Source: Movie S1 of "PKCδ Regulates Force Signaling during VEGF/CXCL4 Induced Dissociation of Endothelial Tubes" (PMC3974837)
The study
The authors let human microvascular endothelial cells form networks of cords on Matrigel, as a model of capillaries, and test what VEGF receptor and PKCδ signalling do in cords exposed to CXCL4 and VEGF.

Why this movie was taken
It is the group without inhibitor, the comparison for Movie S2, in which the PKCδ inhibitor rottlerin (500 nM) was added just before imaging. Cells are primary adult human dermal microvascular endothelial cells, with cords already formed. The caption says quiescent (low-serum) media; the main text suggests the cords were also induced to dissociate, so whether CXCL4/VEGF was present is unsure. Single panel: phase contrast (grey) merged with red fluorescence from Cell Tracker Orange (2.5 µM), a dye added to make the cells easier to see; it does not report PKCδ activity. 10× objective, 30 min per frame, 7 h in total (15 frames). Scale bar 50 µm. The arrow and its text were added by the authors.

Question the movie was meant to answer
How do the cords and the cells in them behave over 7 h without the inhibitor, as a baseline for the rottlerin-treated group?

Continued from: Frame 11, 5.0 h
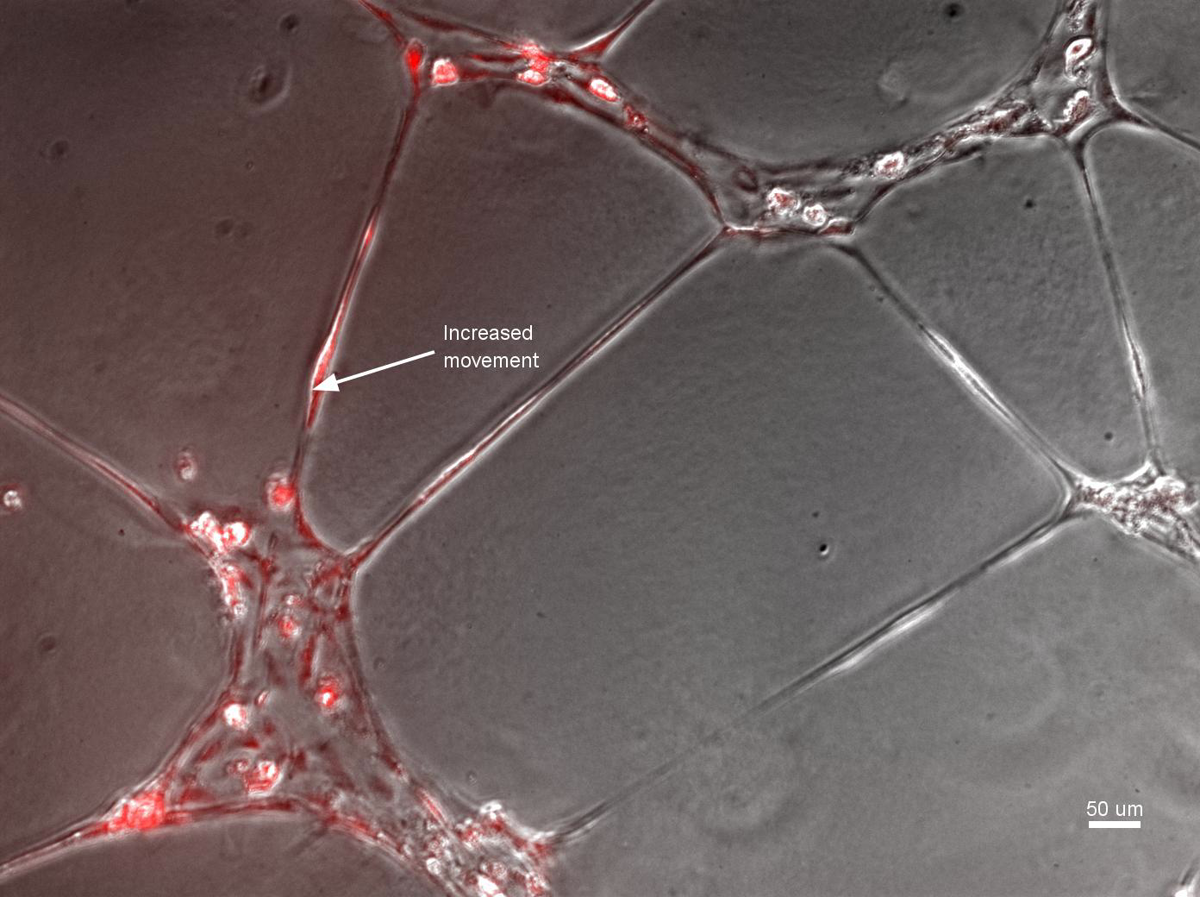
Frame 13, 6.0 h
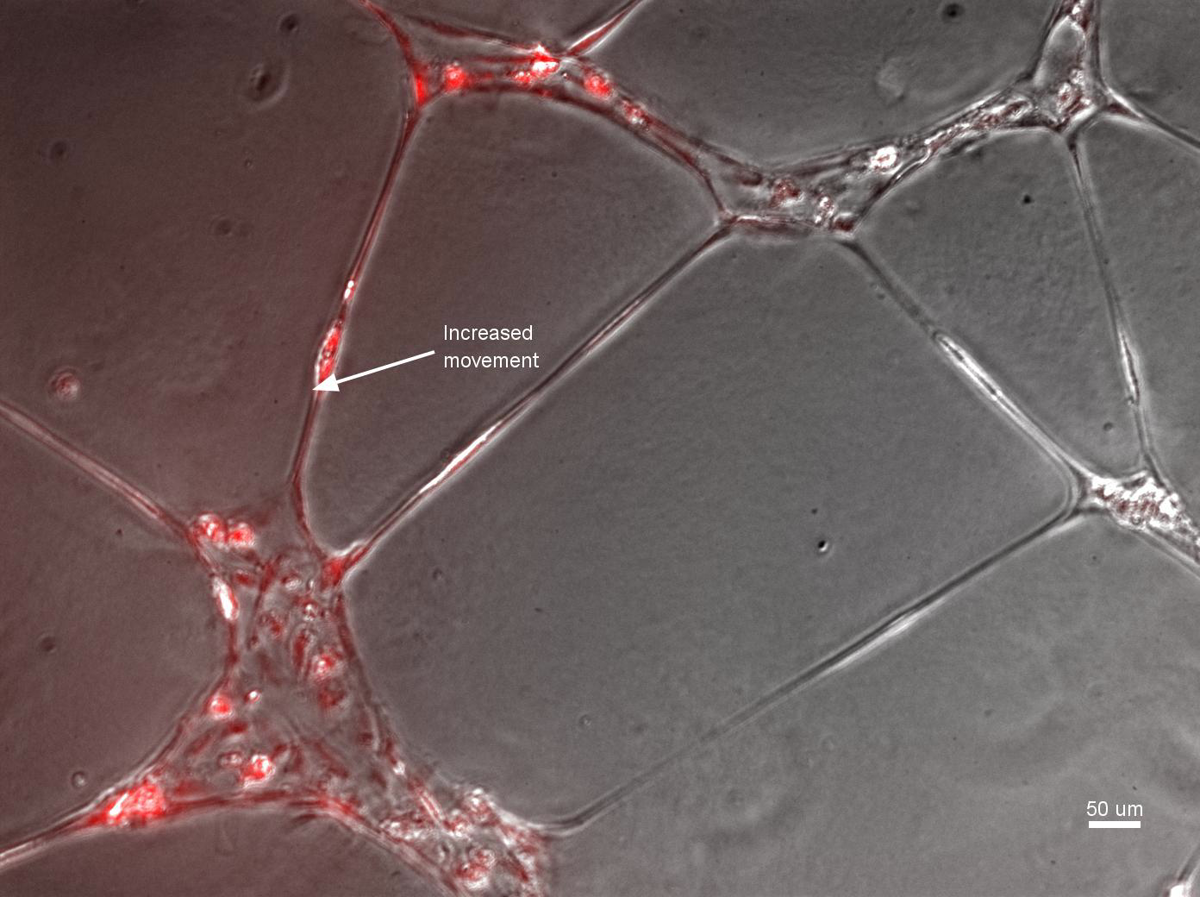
The cords keep holding while their cells move and the nodes lose material, so dissociation here is gradual rather than a collapse. In the arrowed cord, the labelled segment is already granular at 5.5 h and by 6 h is short and swollen, leaving a small bead above it. Its lower end withdraws roughly 35 to 45 µm more, so it has now retreated 70 to 80 µm from its furthest reach at 3.5 h: early movement toward the large node has given way to sustained shortening. Cell contraction or membrane blebbing could explain this, but the strand below survives.

At the cord's upper end, the labelled cell from the upper left node now fills the junction, after travelling roughly 65 µm since 3.5 h, or about 25 µm per hour. It is the clearest migration in the field, and the cord is again broadly joined there, so cell movement can repair an attachment as well as weaken one.

The round body beside the cord is gone by 5.5 h, as is a bright cell in the right-hand upper node by 6 h, leaving a gap; both fit detachment. Along the large node's left edge, the granular cell now looks smooth and spindle-shaped. The right node's corner moves inward about 15 µm, consistent with continued traction.

The thinnest bridge can be traced faintly across its span. Many rounded cells lose phase brightness but keep dye, and the whole image has softened, so focus could explain that.

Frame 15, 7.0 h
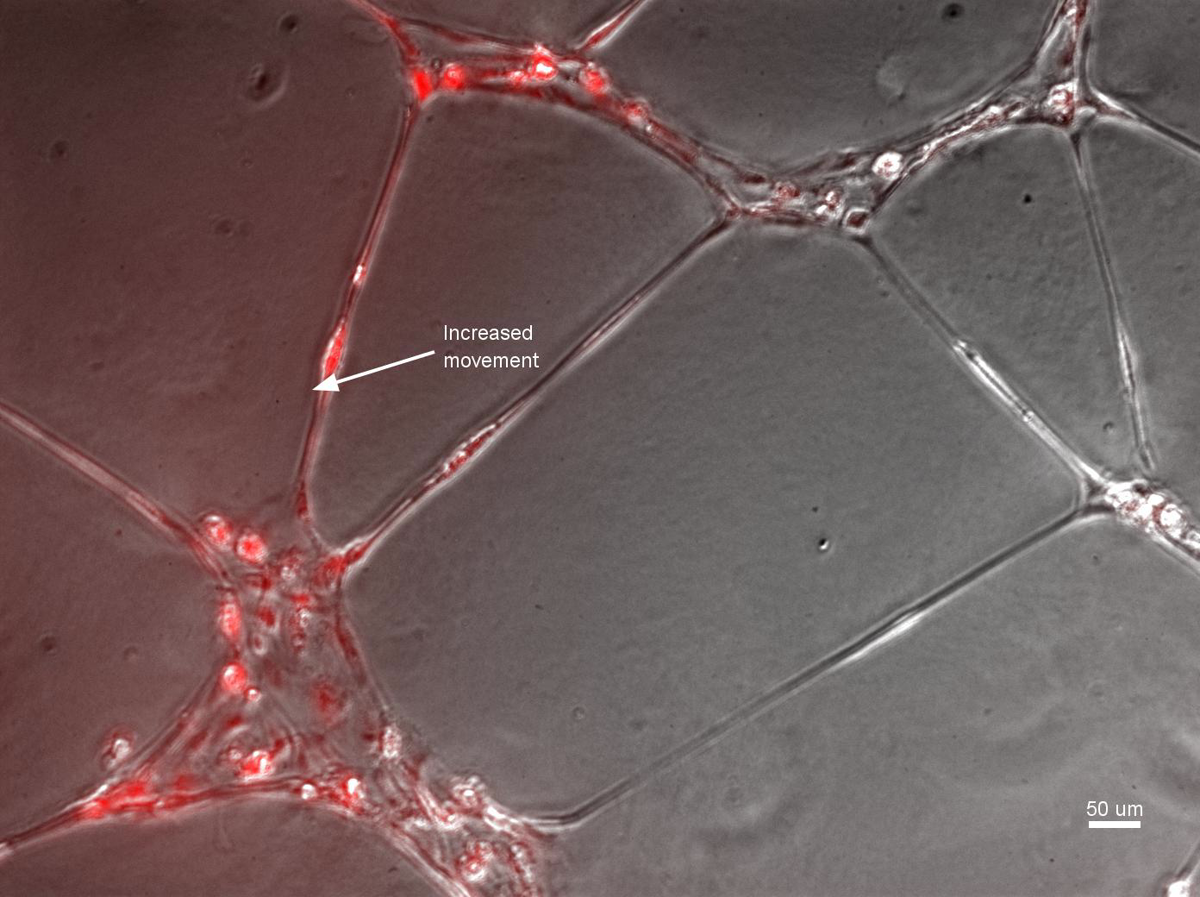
Cells along the cords and node margins are still changing shape and rounding, yet the main bridges survive to the end. On the large node's right edge, a smooth cell becomes granular at 6.5 h and compact by 7 h. On the cord from the upper central node, a long, smooth cell turns beaded after 6.5 h. Blebbing by actomyosin contraction or early death could explain both. Rounding is not always terminal: a labelled cell at the large node's upper corner, spread at 6 h, is compact and phase-bright at 6.5 h and spread again by 7 h, which fits a living, contractile cell better than a dying one. The left-edge cell loses its smooth spindle shape.

At the node's lower-left foot, a bright cluster flattens out as a rounded body appears just outside it, probably a shed cell. The arrowed segment looks less granular but stays short, about 55 µm against roughly 140 µm at 4 h, so it has not re-extended, and its lower link thins. The right node's corner pulls in another 10 to 15 µm, while the thinnest bridge, about 30% longer than at the start, has hardly lengthened since 5 h.

Without rottlerin, then, the baseline is motile cells and gradual shedding within a largely intact network. This movie alone cannot attribute that movement to PKCδ.

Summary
Dermal microvascular endothelial cells hold this network together by pulling on Matrigel and on each other, so it lasts while adhesion resists traction. At 0 h, spread cells fill broad nodes joined by straight, apparently tensed cords. Over 0–2 h the nodes draw inward, the bridges lengthen and the gel is displaced unevenly, reaching about 20 µm typically by 7 h, while some node cells become granular and phase-bright. From 3 to 4 h rounding spreads through the nodes, the arrowed cord loses its broad anchorages, a trailing extension withdraws along the thinnest bridge, and the first loose body appears at 3.5 h. From 4.5 to 6 h a labelled cell migrates into the arrowed cord's upper junction and rebuilds it, while the cord's labelled segment retracts from the large node; more loose bodies pass, consistent with shedding. From 6 to 7 h cord cells turn granular or beaded, at least one rounded cell re-spreads, and the nodes look sparser. The main bridges survive to 7 h. Actomyosin traction with adhesion turnover probably drives this; some cells may be dying, but neither process is labelled.

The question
The movie answers partly. Without rottlerin, cells in and between cords keep changing shape and position, nodes contract and appear to shed cells, and the main cords persist. In the arrowed cord, labelled material first moves about 50 µm toward the large node (0–3.5 h), then its lower end retreats 70–80 µm (3.5–6 h); the clearest migration is the cell entering that cord's upper junction, at about 25 µm per hour. Nodal rounding is clear at 4 h, loose bodies at 3.5 and 5 h, and surviving bridges at 7 h. "Increased movement" is the authors' comparative label, which this single field cannot test. In the rottlerin field, Movie S2, gel displacement reaches a similar size, and rounding and loose bodies also occur, with widespread rounding seen later; one field each cannot show whether that delay is an effect. Rottlerin also inhibits other kinases and can uncouple mitochondria (PMC3056051). With CXCL4/VEGF exposure unsure, induced dissociation and ordinary ageing of Matrigel cords remain unseparated. Replicate tracking and PKCδ knockdown are needed.

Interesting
1. Rounding is concentrated in the crowded nodes, while thin cords persist (4–7 h). Node cells may have weaker gel contact or die sooner. I am confident of the pattern, not the cause. Live caspase-3/7 and membrane-integrity dyes, with integrin staining, would separate death from detachment.

2. Some shape changes reverse and some do not. A cell at the large node's upper corner rounds at 6.5 h and re-spreads by 7 h, and the arrowed segment's beading at 4 h smooths by 4.5 h; but that segment then shortens from about 140 to 55 µm and does not re-extend. Contractile blebbing in living cells could explain the reversals, though sliding neighbours or focus could contribute. I am moderately sure. Faster imaging with a membrane and F-actin reporter, with and without ROCK inhibition, would test it.

3. The thinnest bridge lengthens by about 30%, mostly by 4 h, then barely changes and remains traceable at 7 h. Its cell body stays near its place while the nodes pull away, so fine extensions on either side may be stretching or growing. I am fairly sure of the lengthening, unsure of the mechanism. Mosaic membrane labelling would identify whose membrane spans it, and laser cutting would test its tension.

